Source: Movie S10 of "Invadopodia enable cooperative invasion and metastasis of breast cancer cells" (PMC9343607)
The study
The authors mix two isogenic mouse breast cancer cell lines, 4T1 (metastatic) and 67NR (non-metastatic), and study how the two move, arrange themselves and interact with the surrounding matrix, in 3D spheroids, on 2D surfaces and in mice.

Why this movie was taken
It belongs to a 2D adhesion competition assay. Glass-bottom dishes were coated with poly-L-lysine, with round gelatin islands 5.5 mm across on top. 4T1-mScarlet and 67NR-GFP cells were plated 1:1 on the islands only; after 1 h the inserts confining them were removed, leaving cells free to move. Single panel: 4T1-mScarlet cells in gray (67NR-GFP cells are not shown), the red line is the gelatin/poly-L-lysine interface. The two sides are not labelled. A yellow arrowhead added by the authors marks one cell to follow. Widefield fluorescence, 10X objective, one image every 10 min; printed clock in hh:mm, from 00:00 to about 10:10. Scale bar 50 µm.

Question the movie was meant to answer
How do 4T1 cells behave at the border between the two coatings?

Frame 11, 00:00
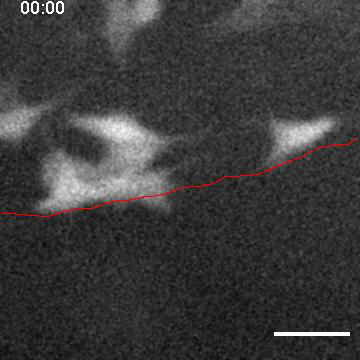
4T1 cells are crawling metastatic mammary carcinoma cells that pull themselves forward by pushing out actin-driven protrusions, anchoring them to the substrate, and contracting the body behind. The two coatings offer different anchorage. Gelatin is denatured collagen, which integrins can bind directly or through fibronectin captured on it, so it supports focal adhesions and traction. Poly-L-lysine holds the negatively charged cell surface mainly by electrostatic attraction, and gives integrins little to grip unless serum or secreted matrix proteins adsorb to it. With the confining insert gone, the experiment asks whether a cell whose protrusions sample both surfaces crosses, turns back or follows the border.

At the start, every mScarlet-labelled cell body lies on one side of the interface. Since cells were seeded only on the islands, that side is probably gelatin and the empty one poly-L-lysine. The cells are already well attached, with angular bodies and thin, tapering processes. A touching group has reached the border, and one member extends a short protrusion across it, while a separate triangular cell lies with one edge along the line, as if its spreading stopped there. A single frame cannot show whether this is preference or simply the seeding limit. Unseen 67NR cells may occupy the apparent gaps and constrain movement.

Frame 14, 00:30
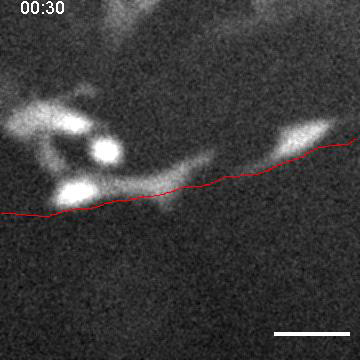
The 4T1 cells at the border are redirecting their spreading along the interface rather than across it. The lower border cell or cells send a tapered process roughly 30 µm along the line, its tip veering back over the presumed gelatin. The small foot across the border persists but has narrowed and not advanced, so it probably failed to build adhesions able to bear traction. The separate triangular cell becomes a spindle parallel to the border, trailing a thin process beside it, which fits contact guidance by the coating edge, though half an hour cannot prove preference.

Behind them, the touching group loosens. One member draws in its processes and becomes a sphere by 00:20, still round at 00:30; this is probably mitotic rounding, with detachment or early death as alternatives. Its neighbour shifts away from the border toward another cell. A compact body also gathers at one end of the lower mass in the last 10 min, by contraction or rounding; its brightening probably reflects thickness, not more mScarlet.

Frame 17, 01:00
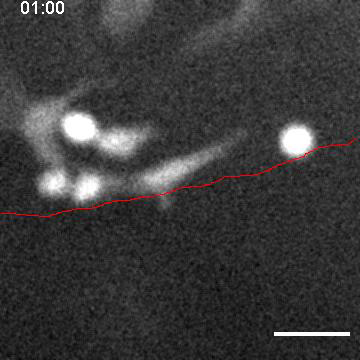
A 4T1 cell divides beside the border. The compact body in the lower group is therefore better read as a separate mitotic cell than as a contracting end of its neighbour: it is round at 00:40, elongated at 00:50 and split into two smaller bodies by 01:00, as anaphase and furrow ingression would produce. The daughters separate roughly parallel to the interface, though one division cannot show that the edge oriented the spindle.

The earlier sphere rejoins its neighbour and respreads without a clear division, weakening the mitotic reading. That neighbour appears to round next, although their contact at 00:40 makes identities uncertain. The spindle cell at the border also retracts its process and becomes spherical by 01:00, probably entering mitosis; detachment remains possible.

The elongated border cell extends its tip about 25 µm further, increasingly inward over presumed gelatin. Its foot across the line remains small and static, so traction there still seems weak. No cell body crosses.

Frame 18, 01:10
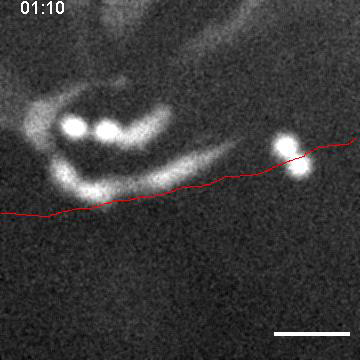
Two more 4T1 cells divide, confirming that the spheres at 01:00 were mitotic rather than detaching. Each has split into two compact bodies within 10 min, as anaphase and furrow ingression would do. The former spindle cell divides steeply across the interface, leaving one daughter largely over the presumed poly-L-lysine. Division, not crawling, has put it there: neither daughter has visibly spread. The axis also runs nearly perpendicular to the mother's earlier elongation along the border, so neither that shape nor the coating edge imposed a parallel division here.

The daughters of the first division are already respreading, probably as the rounded cortex relaxes and adhesions re-form; one lies along the border while the other extends inward. The elongated border cell has withdrawn its foot from the far side, supporting weak anchorage there, though its long process stays in place. The unrounded cell beside the upper pair lengthens away from them over the presumed gelatin.

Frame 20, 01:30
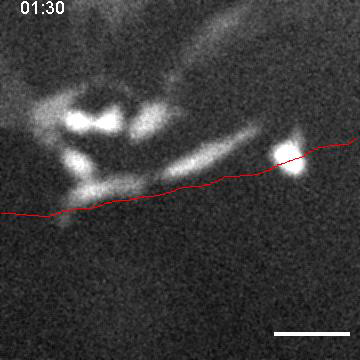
The elongated 4T1 cell at the border is now crawling on its own. It releases its rear from the neighbouring daughter, opening a gap by 01:30, while its tip advances about 13 µm. Its body follows at roughly 1 µm/min, angled slightly inward, so it travels beside the border over presumed gelatin without crossing. Front adhesions probably hold while rear ones let go under contraction.

The border daughter left behind spreads along the line and pushes a short, faint foot across it. This new probe shows that 4T1 cells can still extend onto the far side, though no body follows.

The two daughters straddling the border draw together into one angular mass, sending a short protrusion toward presumed gelatin. Respreading against each other is likely, but overlap hides the boundary and failed cytokinesis is possible. The mass still lies partly across the line. The upper daughters stay round until 01:20, then flatten by 01:30 while joined by a narrow waist, probably an intercellular bridge awaiting abscission.

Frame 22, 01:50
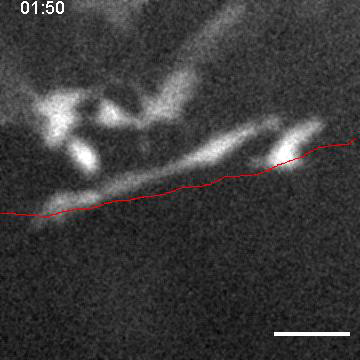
The straddling 4T1 daughters are being pulled back onto the presumed gelatin. Their shared mass polarizes inward, its leading process lengthening by about 17 µm, while most of the part across the border withdraws, leaving a thin rim by 01:50. Front adhesions on gelatin probably bear contraction while the far side releases. Division put them across; renewed polarity brings them back. Whether there are two cells remains unresolved.

The elongated border cell advances its tip another 14 µm, but its gap with the trailing daughter closes by 01:40. That daughter has stretched along the line, perhaps meeting a regrown tail of the leader, so separation was brief. Its foot stays small at the border. Its compact sister pulls free of it but has not spread.

The upper daughters lose their visible waist by 01:50, consistent with abscission, though a thin bridge could persist undetected. One merges in outline with its neighbour; the other keeps a strand to the cell migrating inward, about 1 µm/min.

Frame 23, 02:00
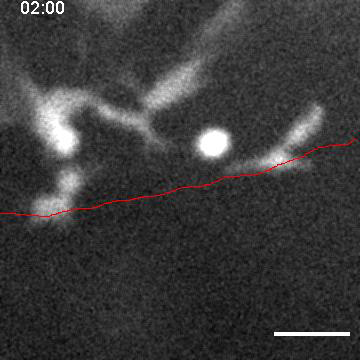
The elongated 4T1 cell that was travelling beside the border has stopped migrating and rounded up, probably to enter mitosis. Within 10 min it draws in its front process and rear tail and becomes a sphere about 20 µm across over presumed gelatin. Loss of most adhesions and a stiffening actomyosin cortex would explain this; detachment or death remain possible until it divides.

The trailing daughter is released at the same time and shortens into a compact mass at the line, with a knob pointing inward. That favours a tension-bearing contact between the two, now broken. Its bright sister has probably moved about 17 µm to join the upper cell, though identities overlap.

The straddling mass now looks like two respreading cells, one pointing inward and one lying along the border, making failed cytokinesis less likely. A short foot again crosses the line, so withdrawal was not complete. An upper daughter flattens and extends a thin process toward the border.

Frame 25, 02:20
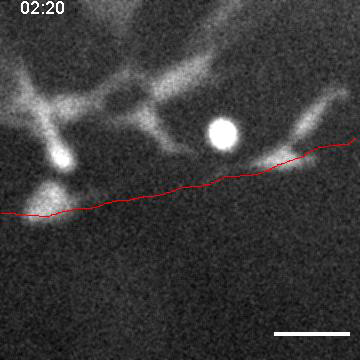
The straddling 4T1 daughters have completed separation: a gap opens between them at 02:10, ruling out the failed cytokinesis considered earlier. They now behave differently. The inward daughter crawls over presumed gelatin, its tip advancing about 20 µm, while its sister briefly compacts, then respreads along the border and touches it again by 02:20. The sister keeps only a short foot across the line, so its probe reaches the far side but its growth follows the edge. The other border daughter absorbs its knob into a broad triangle with its base along the line, again stopping near the interface.

The rounded cell has not divided after 20 min and drifts about 8 µm, as a weakly attached mitotic cell could; its fate stays open.

The upper daughter shifts its body away from the cluster on its far side and extends its process nearly 20 µm toward the border and the rounded cell, while its link to the cluster thins. The cluster's bright end also stretches about 12 µm toward the border. So these cells do approach the line, but none crosses.

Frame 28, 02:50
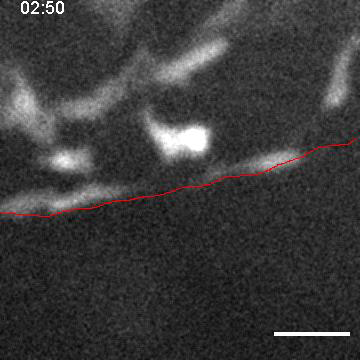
The 4T1 cells at the interface are now growing along it. The broad triangular cell loses its base-on-border shape and sends a process about 25 µm beside the line, ending as a thin band on presumed gelatin. The straddling sister withdraws its short foot across the line and stretches the same way. Far-side adhesions probably yield while those along the edge hold; none crosses.

The inward sister crawls away at about 1 µm/min. A faint strand trails back toward the border sister, so a thin bridge or retraction fibre may persist despite my claim of completed separation.

The rounded cell elongates at 02:30, is round again at 02:40 and extends a process to the upper daughter. No clean split follows, weakening the mitotic reading. By 02:50 both form one bright bilobed mass. Contraction and overlap probably explain the upper daughter's brightening; delayed division or fusion remains possible.

The cluster's bright end pulls free as a separate compact cell and begins spreading roughly parallel to the border.

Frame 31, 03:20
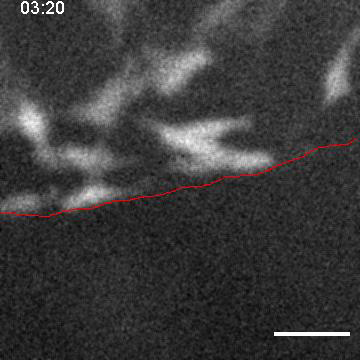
The rounded 4T1 cell and the upper daughter are spreading again, most likely as cortical tension relaxes and adhesions re-form. Their bright bilobed mass flattens and dims by 03:00, pushing out a process that reaches about 25-30 µm along the gelatin side by 03:20. Active respreading argues against death. At 03:00 the mass holds about as much total mScarlet as the rounded cell had before rounding plus the upper daughter, so it fades by thinning, not by losing protein. No cleft separates the lobes, so division or fusion is still unproven.

The straddling sister retreats: its far end withdraws roughly 20 µm along the border, and its body shifts inward until little or none overlaps the line. By 03:10 it touches the spreading mass, so the V-shaped outline that results holds at least three cells. Traction on gelatin, perhaps helped by cell-cell contact, probably outpulls its edge adhesions, so growth along the border was reversible.

The other border band resolves into two cells with a gap between them, one compact beside the line. The compact cell released by the cluster dims as it elongates and meets a process from a neighbour. The inward sister largely stalls. No body crosses.

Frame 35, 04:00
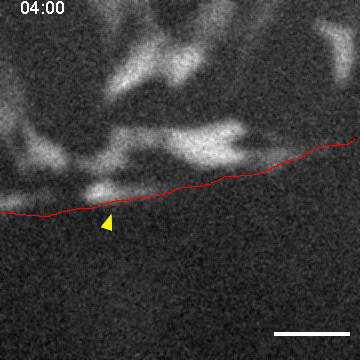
The marked 4T1 cell is repolarizing along the interface. It contracts from a lens shape lying on the line into a compact body by 03:40, its trailing end withdrawing, then sends out a faint process that follows the border for roughly 30 µm by 04:00. This is probably front-rear reorganization: old edge adhesions let go, and new protrusions hold best on the gelatin margin. The cell overlaps the line only slightly and its body does not cross. Rounding without division makes mitosis unlikely here.

The V-shaped group of about three cells does something similar. Its bright lower arm draws back, yet a dim, probably thin process reaches about 17 µm beyond the arm's former tip and meets the border, so the sister's retreat was temporary.

Deeper in, the cell that left the cluster bends to touch the upper cell and the group's tail by 03:50. The upper cell then withdraws and brightens, perhaps through contraction after contact, while the link with the group thickens. Such contacts form and break within 10-20 min.

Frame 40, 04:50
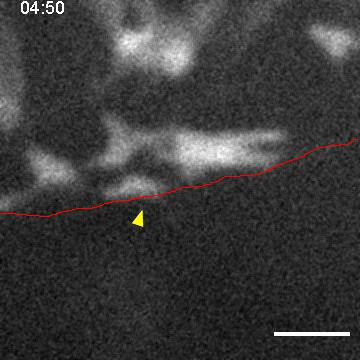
The marked 4T1 cell is now migrating along the border by pulling its body into the process it had laid down there. The bright cell body shifts about 25 µm, with the largest step in the last 10 min, while the rear withdraws only about 10-13 µm and the front barely advances. Front adhesions on the gelatin margin probably held while contraction drew the nucleus and cytoplasm forward. The cell ends as a lens flattened against the line, and its body does not cross.

In the V-shaped group, the inner arm extends nearly 30 µm roughly parallel to the border, while the faint process touching the line shortens by about 15 µm. The tail cell sends a new process inward and only briefly joins its neighbour, around 04:20.

Deeper in, one cell retracts its border-pointing process by over 25 µm and compacts; mitotic rounding is possible but unproven. The inward sister also withdraws its border-facing end, after a short-lived sideways probe. Approach to the border thus remains reversible.

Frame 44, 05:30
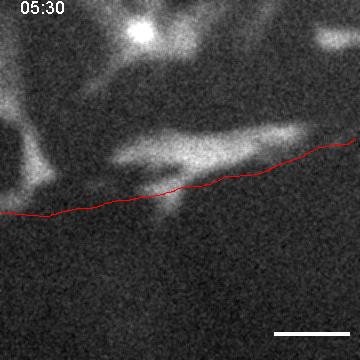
The marked 4T1 cell is now testing the presumed poly-L-lysine while still moving along the gelatin margin. Its body shifts another 20 µm or so as the rear withdraws, and a foot first visible at 05:00 grows to about 16-18 µm across the interface by 05:30. This sustained growth suggests actin polymerization with at least temporary anchorage there. Most of the body stays on gelatin, so it has not crossed.

The V-shaped group and its tail cell consolidate into a spindle parallel to the border. Between 05:00 and 05:10, the tail cell appears joined to the upper cluster by a faint, knobbed bridge of two processes. By 05:20 that link breaks; the tail cell pulls in and the far tip advances roughly 14 µm. Losing this anchor probably let contraction align the group. The boundaries inside are hidden, but the spindle has taken in the tail cell as well as the three or so cells of the V.

One upper cell becomes spherical and very bright, probably rounding for mitosis, with no division yet. The compact cell behind the marked one stretches inward and joins its neighbour.

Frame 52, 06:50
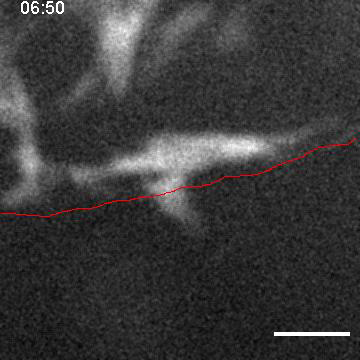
The marked 4T1 cell is now anchoring longer on the presumed poly-L-lysine. Its foot first pulses, reaching about 25 µm past the line at 05:50 and falling back to about 19 µm by 06:00. From 06:20 it lengthens again and slants, reaching nearly 30 µm at 06:30 and holding at 25-30 µm to 06:50 while staying broad, the deepest and most lasting probe so far. Its bulk stays on gelatin, so adhesions there probably still bear most of the traction. The foot looks continuous with the spindle, so ownership is less certain than I implied.

The spindle's leading part first advances beside the border, sending out a thin process. From 06:10 its bright body slides back about 10-15 µm while that process stays extended, so its tip probably holds while contraction pulls the body rearward. A cleft at 06:40 separates this part from the rest. At the other end a knobbed process grows about 25 µm along the gelatin margin and nearly meets the neighbouring border cell.

The bright sphere deeper in divides: at 05:40 two smaller bodies lie in its place beside an unchanged neighbour, with no clear change in the group's total mScarlet. By 06:50 a cell there has respread into a wedge pointing toward the border.

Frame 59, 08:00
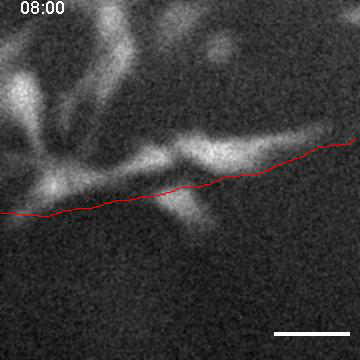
The marked 4T1 cell crosses the interface, the first to do so by crawling. From 07:00 to 07:20 its long foot shortens while its body shifts over the line and compacts, as contraction against far-side adhesions would produce. A new process reaches roughly 40 µm beyond the border by 07:40, then is largely absorbed into an elongated body. At 08:00 close to 90% of its mScarlet lies over presumed poly-L-lysine. Serum or secreted matrix adsorbed there may provide enough integrin anchorage. A dark gap separates it from the spindle, so the foot was probably its own.

The spindle stays on gelatin but comes apart. Its leading body slides back into the rest by 07:20. A bright lobe at its rear then moves along the margin and merges with the neighbouring border cell by 08:00, where mScarlet more than doubles, so a whole cell has probably left the spindle and changed partners. A cleft also opens in what remains, leaving a smaller middle cell behind a larger leading mass; opposing traction may have helped part them. Deeper in, the wedge extends two thin processes toward the border, but its body does not reach it.

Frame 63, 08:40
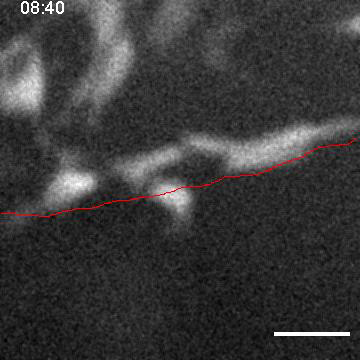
The crossing by the marked 4T1 cell is proving reversible. From 08:00 to 08:20 it drops its slanted outer end and compacts, leaving a short foot pointing straight away from the border. Its body then slips back, its centre moving from about 8 to 3 µm beyond the line, so that it straddles the border by 08:40 with nearly two thirds of its mScarlet still on the far side. Far-side adhesions probably yielded under contraction while the gelatin-side edge held, so reaching presumed poly-L-lysine did not commit it to staying there. A spur from the middle border cell now nearly touches it, but came too late to have started the retreat.

The leading mass of the former spindle resumes migrating beside the border on presumed gelatin. It holds three to four times the mScarlet of the middle cell, so it is probably more than one cell. Its tip advances at least 18 µm and its bulk follows roughly 30 µm, drawing its rear into a thin process that still meets the middle cell.

The border partner keeps gaining mScarlet and compacts into a bright body by 08:20, while its bridge to the middle cell still holds. Arrival of the spindle's rear cell and contraction therefore explain its brightening better than release does. The bridge thins and breaks only by 08:40. Its strand to the cell deeper in also fades, and that cell shortens away from the border.

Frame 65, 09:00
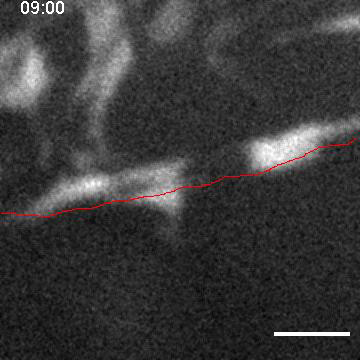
The marked 4T1 cell respreads along the interface instead of moving farther out. Its compact body flattens into a thin triangle whose base lengthens roughly 15 µm beside the line, while a faint foot still reaches about 25 µm over presumed poly-L-lysine. Far-side anchorage therefore persists as adhesion along the edge strengthens. From 08:50 its gelatin-side margin merges with the middle cell. This contact could help hold it at the border, but overlap hides their boundary.

The leading mass, probably more than one cell, completes its separation from the middle cell. Its trailing process breaks contact by 08:50 and retracts about 40 µm in total by 09:00, gathering into a bright, thick body on the gelatin margin whose outer edge now just overlaps the line. Rear adhesions probably failed under actomyosin contraction.

The released border partner quickly re-elongates along the line and touches the middle cell again, so that break was brief. Deeper in, a cell extends a process more than 20 µm to this partner, mostly in the last 10 min, but its body stays back.

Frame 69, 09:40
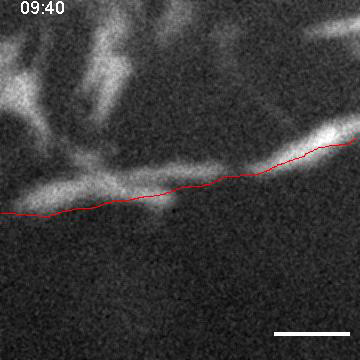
The marked 4T1 cell is giving up most of its hold on the presumed poly-L-lysine. After 09:10 its foot shortens from about 30 to under 20 µm and shifts back along the border, while its mass narrows into a slanting band continuous with the gelatin-side cells. Far-side adhesions probably yield under contraction, with gelatin adhesions or the neighbour contact serving as anchor. Crossed outlines hide whose inner arm this is.

The leading mass also tests the edge. As it moves along the border its outer side spreads several µm past the line over a long front, until about a fifth of its visible mScarlet lies beyond it at 09:40; some of this rim is blur, but it was absent at 08:40. It slides along the interface and does not leave it. Its bulk shifts onward from 09:30, drawing out a faint tail toward the middle cell, whose tip has advanced roughly 25 µm along the gelatin margin. They nearly meet again; a held rear adhesion or a new protrusion could make this tail.

Deeper in, a dim cell sends a long, very thin process that reaches the leading mass by about 09:30. Another withdraws its process from the border group by 09:20, while a third sends a tapering process about 25 µm toward it. None of these bodies reaches the line.

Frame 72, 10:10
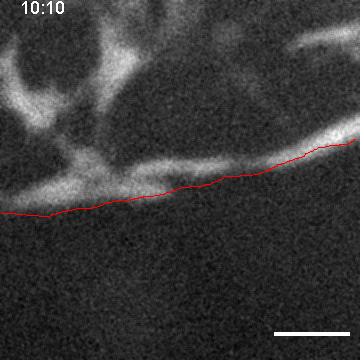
The marked 4T1 cell ends its excursion back on presumed gelatin. Its foot shortens by 09:50, is nearly gone at 10:00, and leaves only a thin rim over the line by 10:10. Far-side adhesions probably released while gelatin adhesions held. Its mass flattens along the border, still merged with its partner, whose far end extends roughly 10 µm along the line.

A cleft opens by 10:00 between this group and the middle cell's rear, while the middle cell's front meets the leading mass's faint tail. The leading mass keeps moving along the border, partly out of view, and its overlap beyond the line shrinks to a narrow rim. Together they resemble a loose file guided by the edge.

Deeper in, one cell draws its body about 15-20 µm toward the border behind its shortening process, then extends a side process toward its neighbour, which sends a faint strand toward the border group.

In this field, 4T1 cells probe, overlap and briefly cross, but mostly follow the margin and return. This fits stronger traction on gelatin, although unseen 67NR cells could contribute.

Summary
4T1 cells move by extending actin-driven protrusions, anchoring them and contracting the body behind. Here that cycle meets a border between gelatin, which integrins can grip, and poly-L-lysine, which probably offers weaker traction. At 00:00 every visible cell body lies on one side, gelatin judging from the seeding. Cells touching the line extend short feet across it, but most of these stall or withdraw while processes lengthen along the margin. Three cells divide beside or near the border between 00:50 and 01:10, and a fourth deeper in around 05:40. One early division places a daughter largely across the line, and by 01:50 most of that mass has been drawn back. Several cells gather into a spindle beside the border by 05:30, then part again from 07:40 to 09:00. From 03:40 the marked cell repolarizes and moves along the border. It probes farther from 05:00, has close to 90% of its mScarlet across the line by 08:00, straddles it again by 08:40 and is back by 10:10. By then the border cells form a loose file along the edge, making and breaking contacts. The leading mass overlaps the line by a narrow rim, but no cell lies wholly on the far side.

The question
In this field, 4T1 cells probe the far coating but mostly turn back and spread or migrate along the border. The return at 01:10-01:50, the crossing at 08:00, the retreat at 08:40 and the edge-aligned file at 10:10 show this best. The authors' legend describes the marked cell as crossing the interface and migrating back to the gelatin layer, which matches the side inferred from the seeding. The answer is still partial: only one cell crawls across, and 67NR cells are hidden. The movie cannot separate weaker adhesion from guidance by the coating edge, cell-cell attachment or obstruction by 67NR cells, and it gives no comparison between the two lines.

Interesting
First, a cell elongated along the border divided steeply across it (01:00-01:10), so division can deliver a cell to a surface it has not crawled onto. In other cells, retraction fibres left by the spread mother guide the spindle, and oncogenic Ras weakens that memory by severing them (PMC7614879); whether this happens in 4T1 is a guess. The event is fairly certain; its generality is unknown. Spindle and adhesion markers, with many divisions scored, would test whether the edge affects orientation.

Second, the marked cell crossed with a gap separating it from visible neighbours (08:00), and merged with one from 08:50 as its return continued. Contact may help retain cells on gelatin, but retreat began before that merger, so confidence is low. Sparse plating, E-cadherin blockade and imaging both lines would test it.

Third, a cell rounded at 02:00 and respread by about 03:00-03:20 without a clear division. Before rounding it carried about twice the mScarlet of a newborn daughter, and the mass it joined lost none. That fits a large cell about to divide, but expression also varies between cells. It may have lost adhesion temporarily, left mitosis without dividing, or divided under overlap. The rounding is clear, the cause uncertain; a nuclear and cell-cycle reporter at 1-2 min intervals would distinguish these.

